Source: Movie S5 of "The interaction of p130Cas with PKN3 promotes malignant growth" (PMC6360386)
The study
The authors use mouse embryonic fibroblasts (MEFs) and cancer cells to ask how p130Cas and the Ser/Thr kinase PKN3 are connected, and what the two proteins do in cell growth and invasive migration.

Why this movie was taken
It is part of a 3D cell-zone exclusion assay. A cell layer on a collagen gel is scratched, then covered with a second collagen layer, so that any cells entering the cleared zone are surrounded by collagen but stay near one focal plane. The cells are p130Cas−/− MEFs carrying doxycycline (Dox)-inducible mCherry-PKN3. Left, labelled - DOX: not induced. Right, labelled + DOX: induced for 24 h beforehand and kept in Dox. Transmitted light only; no fluorescence is shown. The two sides are separate fields filmed simultaneously on two microscopes in the incubator, in 1% serum. One frame every 5 min for about 20 h, starting about 2 h after the scratch. No scale is given.

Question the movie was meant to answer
In cells lacking p130Cas, does inducing PKN3 change migration into collagen, in speed or in manner of movement?

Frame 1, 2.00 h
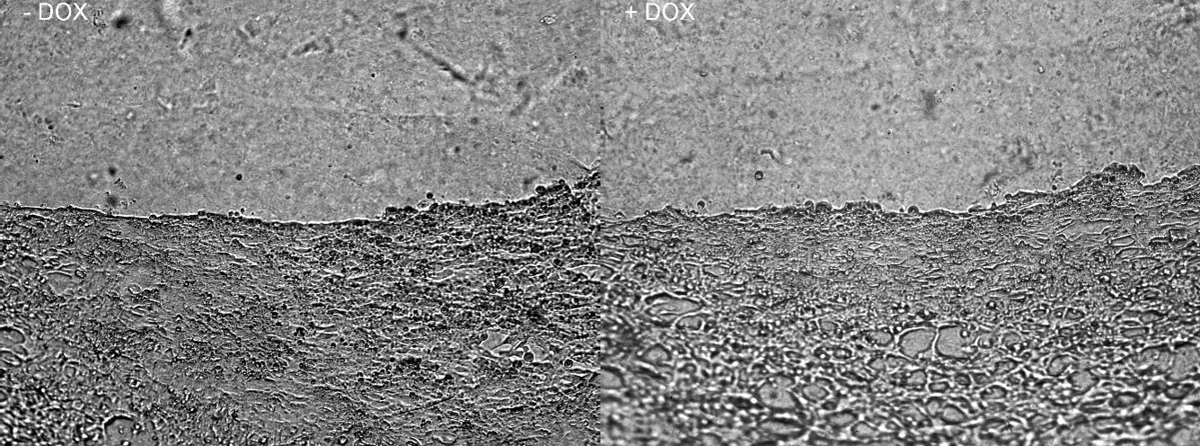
These are fibroblasts packed in a sheet on collagen, with a second collagen layer sealing the cleared zone, so a cell that leaves the edge must move through matrix on all sides. In other work, fibroblasts do this by extending actin-rich protrusions, gripping fibres through integrins, pulling with actomyosin, and squeezing through or cleaving the mesh. p130Cas normally supports this as an adhesion scaffold: Src-family kinases phosphorylate it, and it recruits Crk and DOCK180 to activate Rac. PKN3 is a kinase effector of Rho GTPases, linked to invasion in cancer cells. Because these cells lack p130Cas, the comparison asks what extra PKN3 can do without that partner, to speed or to the way cells move.

At 2 h, invasion has barely begun, if at all. Both sheets end at a sharp border, and the collagen beyond holds no clearly elongated, invading cells. Near the border many cells lie along the edge rather than pointing outward, probably through compaction by the scratch or tension in the sheet. Rounded bodies at the margin may be damaged, loosely attached or not yet respread cells. The induced sheet shows larger openings farther back, but that region is defocused, so I would not attribute them to PKN3. Induction itself cannot be seen here.

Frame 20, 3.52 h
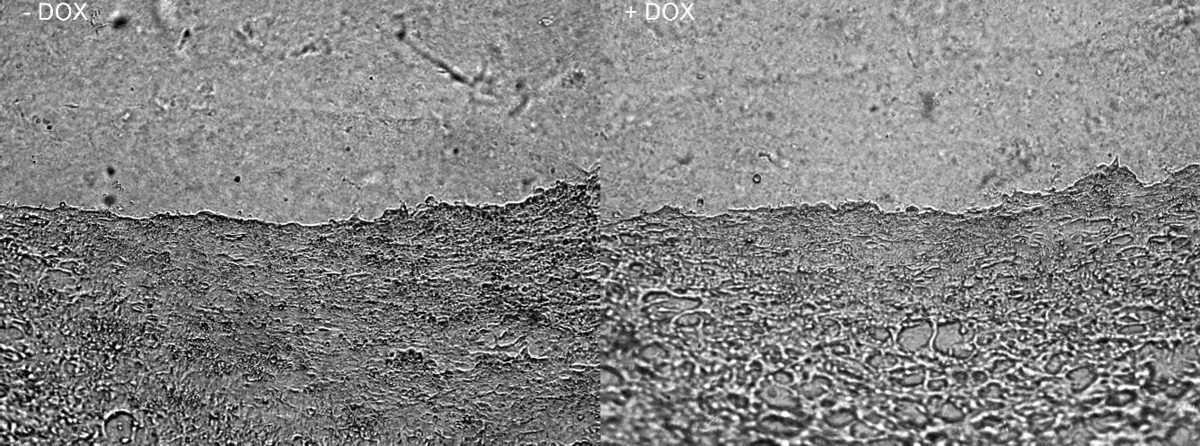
The edge cells are recovering from the scratch and starting to probe the matrix, but neither sheet has moved forward appreciably. In the induced sheet, a cluster of rounded bodies on the bulge at the margin flattens into a smoother contour. From about 2.8 h a narrow spike emerges from its tip and lengthens through 3.5 h, the clearest protrusion into collagen so far. It is probably an actin-driven extension testing fibres for integrin grip, with no cell body yet following it.

The uninduced margin also changes: its rounded bodies become less distinct and small bumps appear along the border, which fits cells respreading and re-forming adhesions, though a slight focus change could contribute. This supports the earlier idea that some rounded bodies were cells not yet respread. Recovery therefore occurs with or without induced PKN3, and one spike cannot show that PKN3 promotes protrusion. Behind both edges, most cells still lie parallel to the border.

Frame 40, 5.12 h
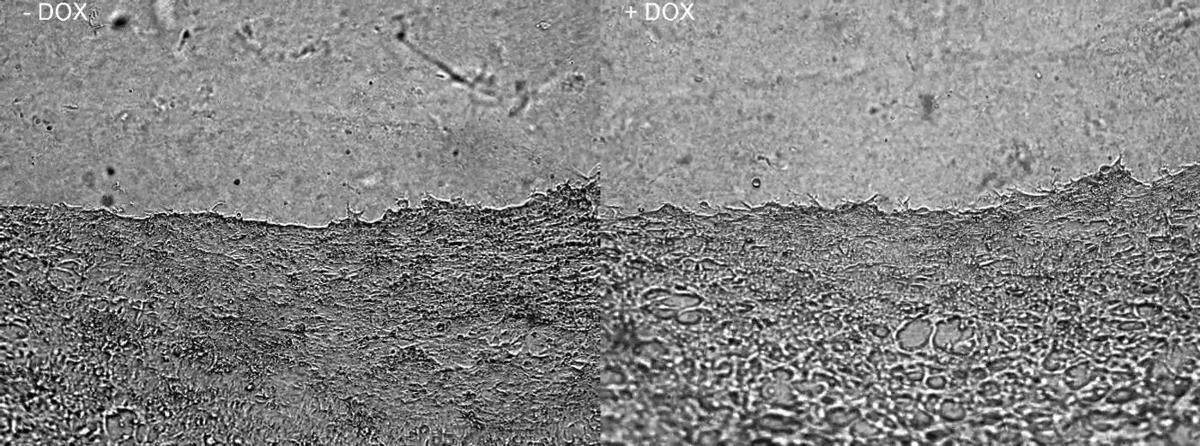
The edge cells in both sheets are moving from recovery to active probing of the collagen. Short, pointed protrusions now break up the border, increasing gradually from about 4 h, while the sheet boundary barely advances and no cell body has clearly left. Cells in 3D collagen often extend narrow pseudopods instead of broad lamellipodia, because actin must push between fibres. These spikes are probably that, with integrins testing for holds firm enough to pull on.

The uninduced cells protrude too, so p130Cas is not strictly needed to start probing, and neither is induced PKN3. Their spikes cluster on one stretch of the margin, while much of the rest stays smooth. In the induced sheet spikes are spread along more of the border, and the earlier one at the bulge persists without a body following. PKN3 may favour protrusion through Rho-linked actin remodelling, but local density, scratch damage or focus could produce the same difference between two single fields.

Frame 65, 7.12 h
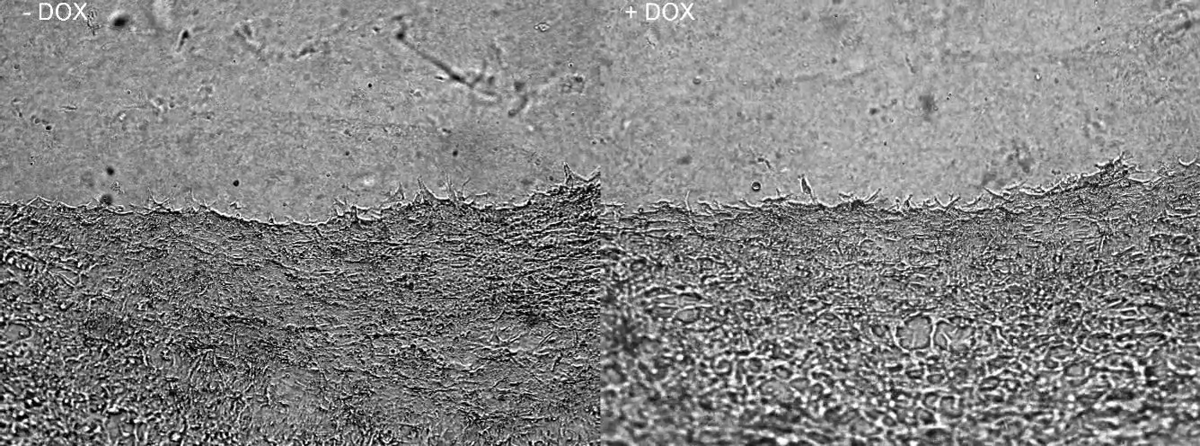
Invasion proper now begins: one induced cell moves its body, not just a protrusion, into the collagen. It extends a thin process at about 5.4 h and swings it outward by 5.8 h. The process then thickens into a spindle, and by 6.8 to 7.1 h most of the body lies beyond the margin, with a narrow rear still at or near the sheet. This protrude-first, body-follows order fits mesenchymal migration: the front probably grips fibres through integrins, and actomyosin then pulls the nucleus and rear through the mesh. Rounded, blebbing movement looks unlikely for this cell. A neighbour extends a slender process from about 6.2 h, but no body follows.

The uninduced cells also progress, with longer, more outward-pointing spikes that now reach stretches previously smooth, though no body clearly separates. p130Cas is therefore not essential for this cell's entry, but a single leader cannot show that PKN3 speeds invasion. Both sheet fronts remain nearly stationary.

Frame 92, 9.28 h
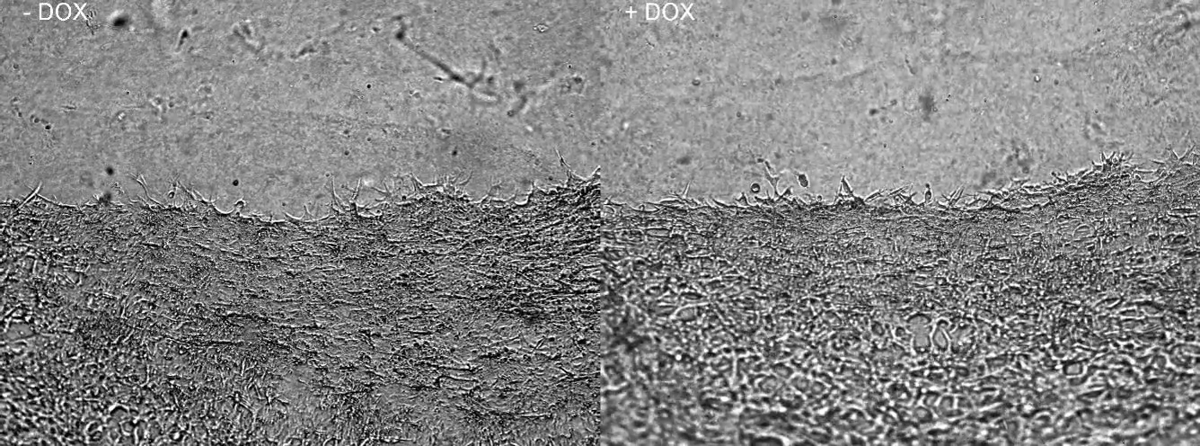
The first induced invader breaks away from the sheet and then begins to divide inside the collagen. Its rear pulls off the margin by about 7.5 h, leaving a small remnant behind, so its rear adhesions have probably let go. Its front process lengthens and bends sideways by 8.6 h, but the body gains little ground. It then draws into a smooth, round body by 9.2 h, and at 9.3 h a waist forms across it. Rounding followed at once by a furrow is mitosis entering cytokinesis, so this compaction is not a switch to amoeboid movement, and the elongated, protrude-first entry still reads as mesenchymal. Two neighbours follow: one pushes out a forked body on a narrowing rear stalk, and from about 8.2 h another rises as a tapered body behind a long process.

An uninduced cell also gets its body out. It lies as an arched spindle beyond the margin from about 7.4 h, frees its rear by about 9.0 h and rounds up in the collagen, its front process still reaching outward to a neighbour's. Other uninduced cells lengthen and fan their protrusions along more of the border. Separation therefore occurs in both fields, in one cell each and about 1.5 h apart, too few to judge speed.

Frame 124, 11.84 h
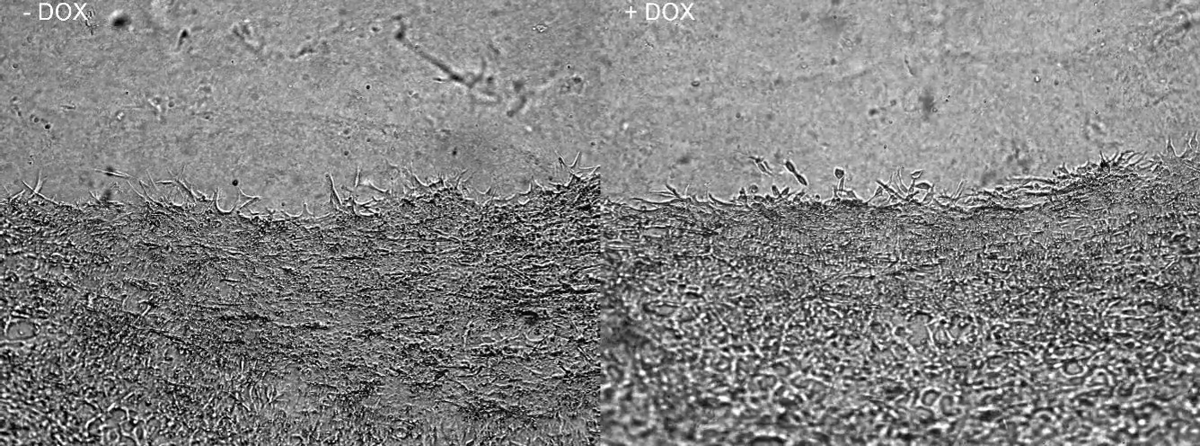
The first induced invader completes its division inside the collagen. The furrow pinches it into two bodies by about 9.4 h, and both stretch into tapered spindles by about 11 h, lying end to end and creeping outward. Respreading suggests the daughters regain matrix adhesion, favouring mesenchymal movement. Division also means that these two free bodies represent only one escape.

The second induced invader does escape: between two frames at about 9.4 h its rear stalk snaps off the margin and recoils, as expected if the cell was stretched between a gripping front and a rear that would not let go. It then moves slightly farther out as a thin cell. Another cell, first triangular, gathers its body at the outer end of a narrow stalk by 11 to 11.8 h.

Uninduced cells leave too. The body freed earlier is drawn up into its own front at about 9.5 h. A second cell pushes a long process outward from about 9.3 h, its body thickens into a spindle at the far end, and by 11.5 to 11.8 h its tail has thinned and drawn back from the process that linked it to the margin. Escape therefore no longer distinguishes the fields, although the induced cells look thicker and the uninduced ones more slender and branched.

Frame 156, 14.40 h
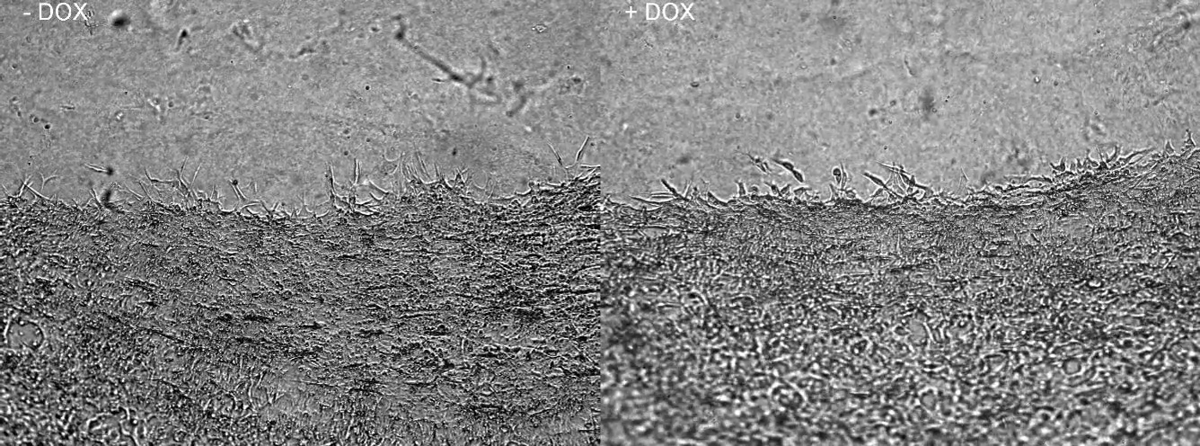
The induced invaders have escaped the sheet but now barely travel, so leaving it and moving efficiently through collagen look like separate problems. The daughters stay end to end; the inner one shortens at about 13.1 h and stretches again, with little net progress, and the thin escaped cell beside them also gains little. Their fronts probably pull on fibres without firm grip, or the mesh holds the nucleus back. Missing p130Cas could contribute: in other work on flat surfaces, p130Cas-null fibroblasts take apart adhesions slowly [PMC2956669]. The stalked cell stays rounded, and from about 13.8 h part of its stalk resolves into a slender second cell lying alongside, so what looked like a tether was at least partly a neighbour.

Recruitment continues meanwhile: neighbouring induced cells gather into thick, outward-pointing spindles, and the bulge bears more short spikes. These elongated shapes favour mesenchymal invasion.

Uninduced cells do the same. The far-reaching spindle, now clear of its sheet, slides outward by about half its length by 13.1 h and then nearly stops. A three-pronged cell draws its rear off the margin between about 12.8 and 13.8 h. Entry, escape and then stalling are thus shared by both fields, and separation is not specific to induced PKN3.

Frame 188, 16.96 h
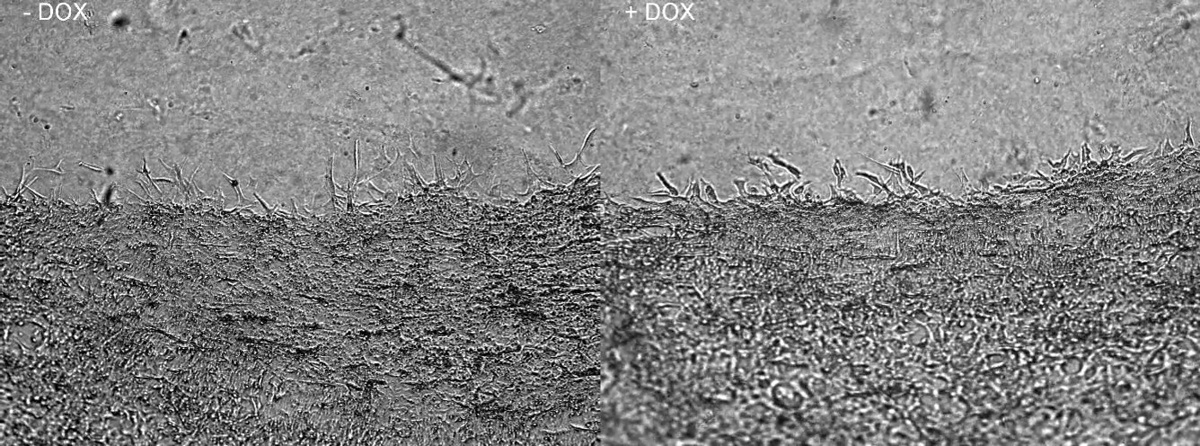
Both populations are still recruiting edge cells into the collagen. In the induced field, left of the escaped group, neighbouring cells that were low or thin at 14.4 h stand up as tapered, outward-pointing bodies by about 15.7 h and hold that posture. The bulge also carries more and thicker spindles. Actomyosin is probably pulling the nucleus into processes that have already gripped fibres, again consistent with mesenchymal entry.

The daughters edge outward only slightly, so slow travel after entry persists, and PKN3 does not obviously relieve it. The rounded, stalked cell holds still until about 16.6 h, then elongates and pushes out a new front, so a rounded pause does not end its mesenchymal movement.

Uninduced cells reach farther. One straight process grows well past its neighbours, and a slender cell near the edge of the field stretches outward, its rear attachment unresolved. Bodies follow here too: a star-shaped cell with a dark, compact body climbs away from the margin from about 15.1 h, on branches shared with its neighbours. Reach is therefore greater without induction, and body entry occurs in both fields. The induced cells look thicker, but focus and optics differ between the two fields, so this is weak evidence for a PKN3 effect.

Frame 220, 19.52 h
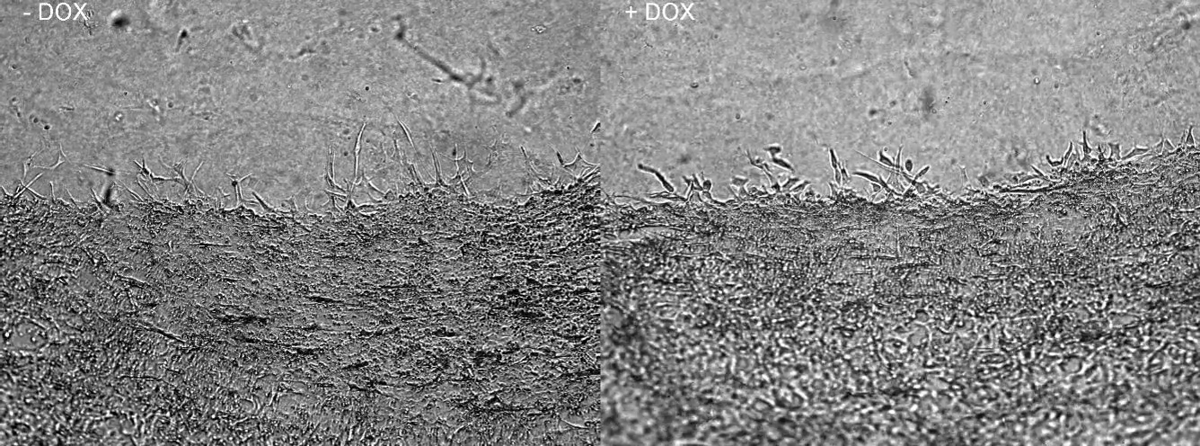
Invasion continues in both fields by stretching and pulling, and more uninduced cells escape. The slender cell near the edge of the uninduced field moves outward from about 17.8 h, and by 18.6 to 19.5 h only part of it remains in view, with collagen between it and the sheet. By 18.2 h another slender spindle lies well beyond the margin with no visible link back. In the longest straight process a swelling, probably the nucleus and cell body, appears far from the sheet by 18.9 h, so at least one of these long, fine protrusions does draw its body after it.

Some stalled induced cells also move again. The stalked cell, now a spindle, stretches outward with a second body in line behind it. The outer daughter swings away from its sister and advances by about half a cell length, broadening at its front. A spindle left of the escaped group lengthens and appears to free its rear by 19.5 h, and the bulge sends out a taller spike. A compact cell near another spindle rounds completely at 18.6 to 19.0 h and is oval again by 19.5 h; no division is seen.

Neither faster travel nor a switch to amoeboid movement is evident with PKN3: its cells pause, round and re-elongate, while uninduced cells reach as far or farther. These two fields cannot establish an effect on speed.

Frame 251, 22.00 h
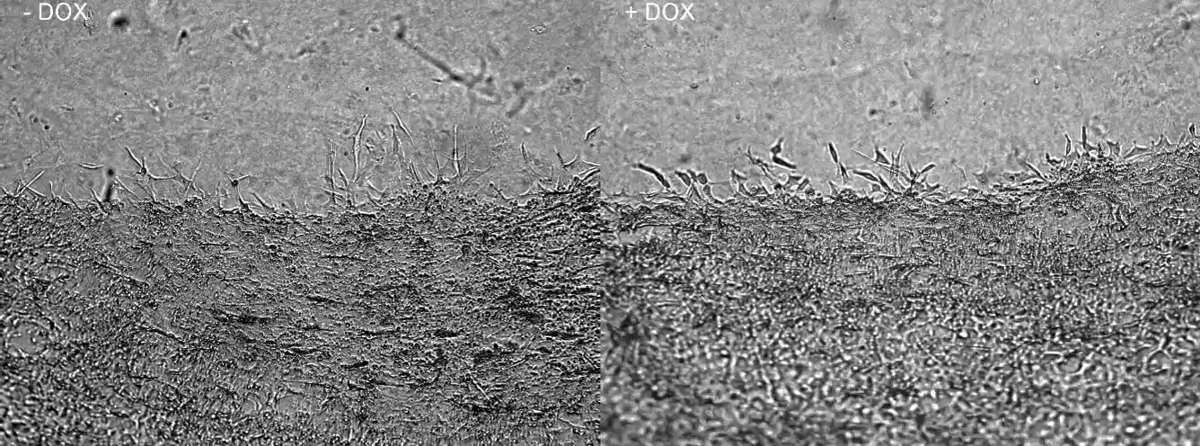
A second division now places an induced cell in the collagen. On the margin beyond the bulge, a tapered edge cell rounds up at about 21.3 h and is split into two by 21.6 h. The inner daughter flattens back onto the sheet, while the outer one stretches and moves clear of it by 22 h. Its mother's process had already pointed outward, so division along that axis probably hands the outer daughter a ready position in the matrix.

Elsewhere invasion stays slow, with more change in shape than in distance. The induced spindle left of the escaped group draws its rear outward while its front barely advances, leaving a gap crossed only by thin strands; rear release and actomyosin shortening behind a held front would explain this. The formerly stalked cell, now the outer of two spindles in line, edges farther out. The outer daughter of the first division becomes taller and irregular by about 21.6 h but gains little. The cell that had rounded stretches out again as one cell, so it had not divided.

Uninduced cells keep extending: one upright process lengthens markedly, another reaches farther out, and several slender cells stay clear of their sheet.

By 22 h, p130Cas-null cells enter collagen and leave the sheet with or without induction. Induced cells look thicker, but I see no amoeboid switch and no gain in reach or speed; replicate fields and tracking would be needed.

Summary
Fibroblasts enter collagen by pushing out protrusions, probably gripping fibres through integrins, then pulling the body forward and releasing the rear. Here both p130Cas-null sheets started with sharp borders at 2 h, recovered from the scratch, and were probing with short spikes by about 5 h. In the induced field, one cell moved its body into collagen by about 7 h, left the sheet by 7.5 h, rounded and divided at 9.3 to 9.4 h, and its daughters respread by 11 h. A second cell snapped its rear free at about 9.4 h, and more thick spindles followed. Uninduced cells also left: one freed its body by about 9.0 h, a spindle was clear by 11.84 h, a three-pronged cell by 13.8 h, and others by 18.2 to 19.5 h. In both fields escaped cells mostly stalled, changing shape more than position. The sheets themselves barely advanced, so entry was mostly by individual cells and not by collective movement.

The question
In these cells the movie shows no clear PKN3 effect on speed and no change in manner of movement. Both fields go from spikes at 5.12 h to elongated invaders, without an amoeboid switch; rounded induced cells either divided or stretched out again. First escape came about 1.5 h earlier with induction, but in one cell per field. Reach beyond the starting edge was similar at 11.84 and 14.40 h, and by 16.96 to 22.00 h it was about one and a half times greater without induction. In the companion movie of the same cells with p130Cas restored, many more cells break away and the induced field is clearly ahead by 11.84 h. Together these fit a requirement for p130Cas in PKN3-driven invasion, as does reported binding between the two proteins [PMC7594087]. With one field per condition, proof needs replicate tracking, confirmed induction and a Dox-only control.

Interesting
Induced cells appear as thicker, shorter spindles, uninduced cells as longer, thinner, branched ones. PKN3 might alter cell shape independently of p130Cas, but stronger contractility is not the simple prediction, since PKN3 activates the RhoA inhibitor ARHGAP18 in other cells [PMC7594087]. Confidence is low, because focus differs. Swap microscopes, image labelled membranes and nuclei, and compare kinase-dead PKN3.

Many processes extend for hours before a body follows, and cells that escape soon stall; one rear snapped free within a single frame, as if held under tension. Slow adhesion turnover could explain this, because p130Cas-null fibroblasts disassemble adhesions slowly on flat surfaces [PMC2956669]. Nuclear passage through small pores is an alternative. The stalling is moderately certain, the cause is not. Track nuclei and adhesions with p130Cas restored, and vary collagen pore size or inhibit proteases and myosin.

Two induced cells divided in or at the collagen, at 9.4 h and 21.4 to 21.6 h, and the second division left the outer daughter clear of the sheet. Division along an outward-pointing process could thus add free cells without migration, and would inflate counts of invaders. The divisions are clear, their importance is not. Count divisions in both fields with labelled nuclei, and repeat with a proliferation block.

